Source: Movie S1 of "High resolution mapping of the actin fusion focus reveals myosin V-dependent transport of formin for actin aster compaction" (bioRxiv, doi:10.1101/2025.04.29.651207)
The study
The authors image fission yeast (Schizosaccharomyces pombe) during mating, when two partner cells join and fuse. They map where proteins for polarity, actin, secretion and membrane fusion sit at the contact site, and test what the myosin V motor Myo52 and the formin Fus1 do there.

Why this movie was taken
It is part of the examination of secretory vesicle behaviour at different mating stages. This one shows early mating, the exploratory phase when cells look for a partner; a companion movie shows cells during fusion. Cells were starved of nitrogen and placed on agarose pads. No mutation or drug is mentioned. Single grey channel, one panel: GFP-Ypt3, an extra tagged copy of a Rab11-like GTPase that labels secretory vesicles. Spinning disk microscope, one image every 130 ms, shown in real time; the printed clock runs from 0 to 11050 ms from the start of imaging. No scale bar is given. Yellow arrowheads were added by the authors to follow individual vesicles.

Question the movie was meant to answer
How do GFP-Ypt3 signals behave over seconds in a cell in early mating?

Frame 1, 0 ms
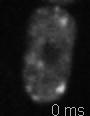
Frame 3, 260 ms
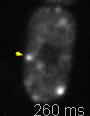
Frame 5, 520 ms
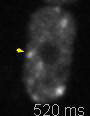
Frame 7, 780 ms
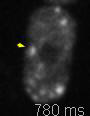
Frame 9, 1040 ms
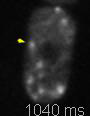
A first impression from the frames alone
Ypt3 spots reappear at the same few cortical positions after gaps, as if the pole has discrete docking sites. Seen: spots are not spread randomly around this pole. The shoulder position is occupied from the start to about 4550 ms and again from about 9750 ms. The position between shoulder and tip holds a spot around 2730-3120 ms and again around 7150-9100 ms, at nearly the same place. The tip position is occupied around 3510-6630 ms and again around 8060-9100 ms. A flank position also shows signal at several times. By eye, neighbouring positions are about 1 µm apart if the cell is 4 µm wide. Inference: vesicles may be captured repeatedly at stable landmarks (exocyst or formin clusters, cable ends, gaps between ER-plasma membrane contacts), while occupancy, not site position, changes over seconds. The notes treated each spot as a separate event and did not link recurrences.

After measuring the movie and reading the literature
Vesicle spots reuse two cell-end places
In one mating yeast cell, bright vesicle-marker spots rest for seconds at separate places around one cell end and two of the four places named by the first reader are emptied and used again, but eleven seconds in a single focal plane cannot show whether these are fixed docking sites, chance or spots slipping out of focus.

The claim of fixed docking sites cannot be tested here: it needs 3D imaging, site markers and more cells, and the one statistical test possible is inconclusive. Against randomised positions p runs from 0.04 to 0.18 with the detection threshold, and planted fixed sites are often missed.

What is seen is narrower. Fission yeast seeking a mate send secretory vesicles to the cell ends. In this one cell, GFP-Ypt3 spots rest at separate positions around one pole, as stripes with dark gaps in a kymograph around the outline, while moving vesicles make slanted lines. Of the four recurrences the first reader named, two hold. The shoulder is empty for about 3.8 s and refilled 1.6 px away. The intermediate position is clearly empty for about 0.8 s, holds weak or shifted signal or nothing for about 2 s more, and is refilled 0.4 px away. The tip only dims. The bright late flank spot is an internal body moving outward. At least two other resting positions had no bright return.

Focus remains a serious rival. Drift is under 1 px and the cell interior is unchanged when the shoulder refills. But when the shoulder is lost, at frames 36-38, texture in the nucleus band and lower cytoplasm changes strongly, though not in the upper cytoplasm. A partial focus change may have hidden that spot.

By eye, places sometimes fill as a neighbour empties (frames 16-19, 25-29, 72-75). I tested whether carriers move between them. Timing is suggestive for the closest pairs (p=0.03) but not for all adjacent pairs (p=0.10). The recipient gains less than the donor loses, hardly anything in one case, and the needed speed exceeds that of the tracked vesicles. Hand-over stays a possibility.

The source paper shows this cell for 1.3 s in Fig 3B and uses the movies to count long-range movements. I found no mention of re-used positions in Fig 3, Fig S4 or the passages read. The idea is in print for budding yeast: vesicles tether repeatedly at transient hot-spots, perhaps at cable ends or Boi2 patches. The exploratory polarity patch of mating fission yeast jumps over about a minute, too slowly for these changes.

Verdict: resting places are real in this cell and two are re-used; cause unknown. Short-lived hot-spots are the likeliest reading (about 40%), with chance and focus (about 25% each) open. Movie S2 gives no repeat.

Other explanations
1. Chance re-use of a short arc, about 25%. FOR: pole arc about 70 px with 6 positions; the null alone gives 1-3 returns. AGAINST: sub-pixel agreement at one position, dark gaps between stripes. Not excluded.

2. Same spots leaving and re-entering a single focal plane, about 25%. FOR: nucleus-band and lower-cytoplasm texture change at frames 36-38 when the shoulder is lost; shoulder fit width rises from 2.4 to 3.9 px and tip width from about 2 to about 3 px as they fade, as defocus would give (fits of dim spots also broaden). AGAINST: upper cytoplasm unchanged at 36-38; interior unchanged at 73 when the shoulder refills; the tip stays bright at 36-38.

3. Stable landmarks as the first reader proposed (exocyst/formin clusters, ER-free gaps), about 5%. FOR: two re-uses. AGAINST: two positions not brightly re-used, drift of 3-5 px within visits, no marker. The movie does not test it directly.

4. Lateral hand-over of one carrier between neighbours (can coexist with the best explanation), about 15%. FOR: three changeovers look like it by eye; loss-gain timing for the two closest pairs p=0.03. AGAINST: p=0.10 with all adjacent pairs; non-adjacent pairs p=0.21 (control); the recipient gains less than is lost (intermediate to tip 74->11 v 8->37; intermediate to shoulder 55->14 v 11->33; shoulder to intermediate 97->60 v only 38->42); the implied 37 px/s is faster than the tracked movers at 10-19 px/s; frame 27 is diffuse.

5. Golgi/endosome bodies near the cortex rather than docked vesicles (can overlap with all). FOR: the flank body comes from inside; fits lie 3-6 px inside the outline; about 45% of puncta were Ypt3-only in a published study. Not tested.

6. Drift, repeated frames: rejected.

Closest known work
Nearest: PMC9671497 (opened, passages). Budding-yeast buds, GFP-Sec4, 176 ms per 3D stack. It names tethering 'hot-spots', transient locations where vesicles tether sequentially and/or simultaneously, and suggests cable ends or Boi2 patches (median 16.5 s). Same: repeated use of a cortical place over seconds. Differs: species, Rab, 3D with fusion read out. Left as new: only a possible example in a mating fission yeast cell (2 re-used positions, 1 cell), with spacing and vacancy measured.

PMC4833314 (opened, passages): fission yeast cytokinesis, vesicles arrive on cables, deposition relatively even along the furrow, Ypt3/TRAPP-II tethering. Differs: division site; no re-use in the passages read.

PMC6070293 (opened, passages): Ras1-GTP patch in mating fission yeast explores the cortex in discrete jumps, model lifetime about 60 s. Differs: far slower than these changes.

PMC3386988 (opened, passages): exocyst dots travel to fission yeast tips at about 1.2 µm/s. Differs: no recurrence in the passages read.

PMC3322162 (not opened, abstract opening): cortical ER positions endocytosis in yeast; background to the ER-gap idea only. Searches: checks.

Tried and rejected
- First contour caught the neighbouring cell and was redrawn.
- Focus jump at frame 73, suggested by a correlation dip: not seen away from the pole. The same test did find a change at 36-38 in two of five regions, so focus stays as a rival.
- Hand-over as main explanation: demoted after the timing and intensity tests. A planted perfect hand-over gives p=0.002, so the timing test can detect one.
- Antagonism between places: correlations -0.55 to -0.09; too few visits to claim.
- Recurrence test: four thresholds, two tolerances, weak power.
- Tip and flank recurrences dropped.

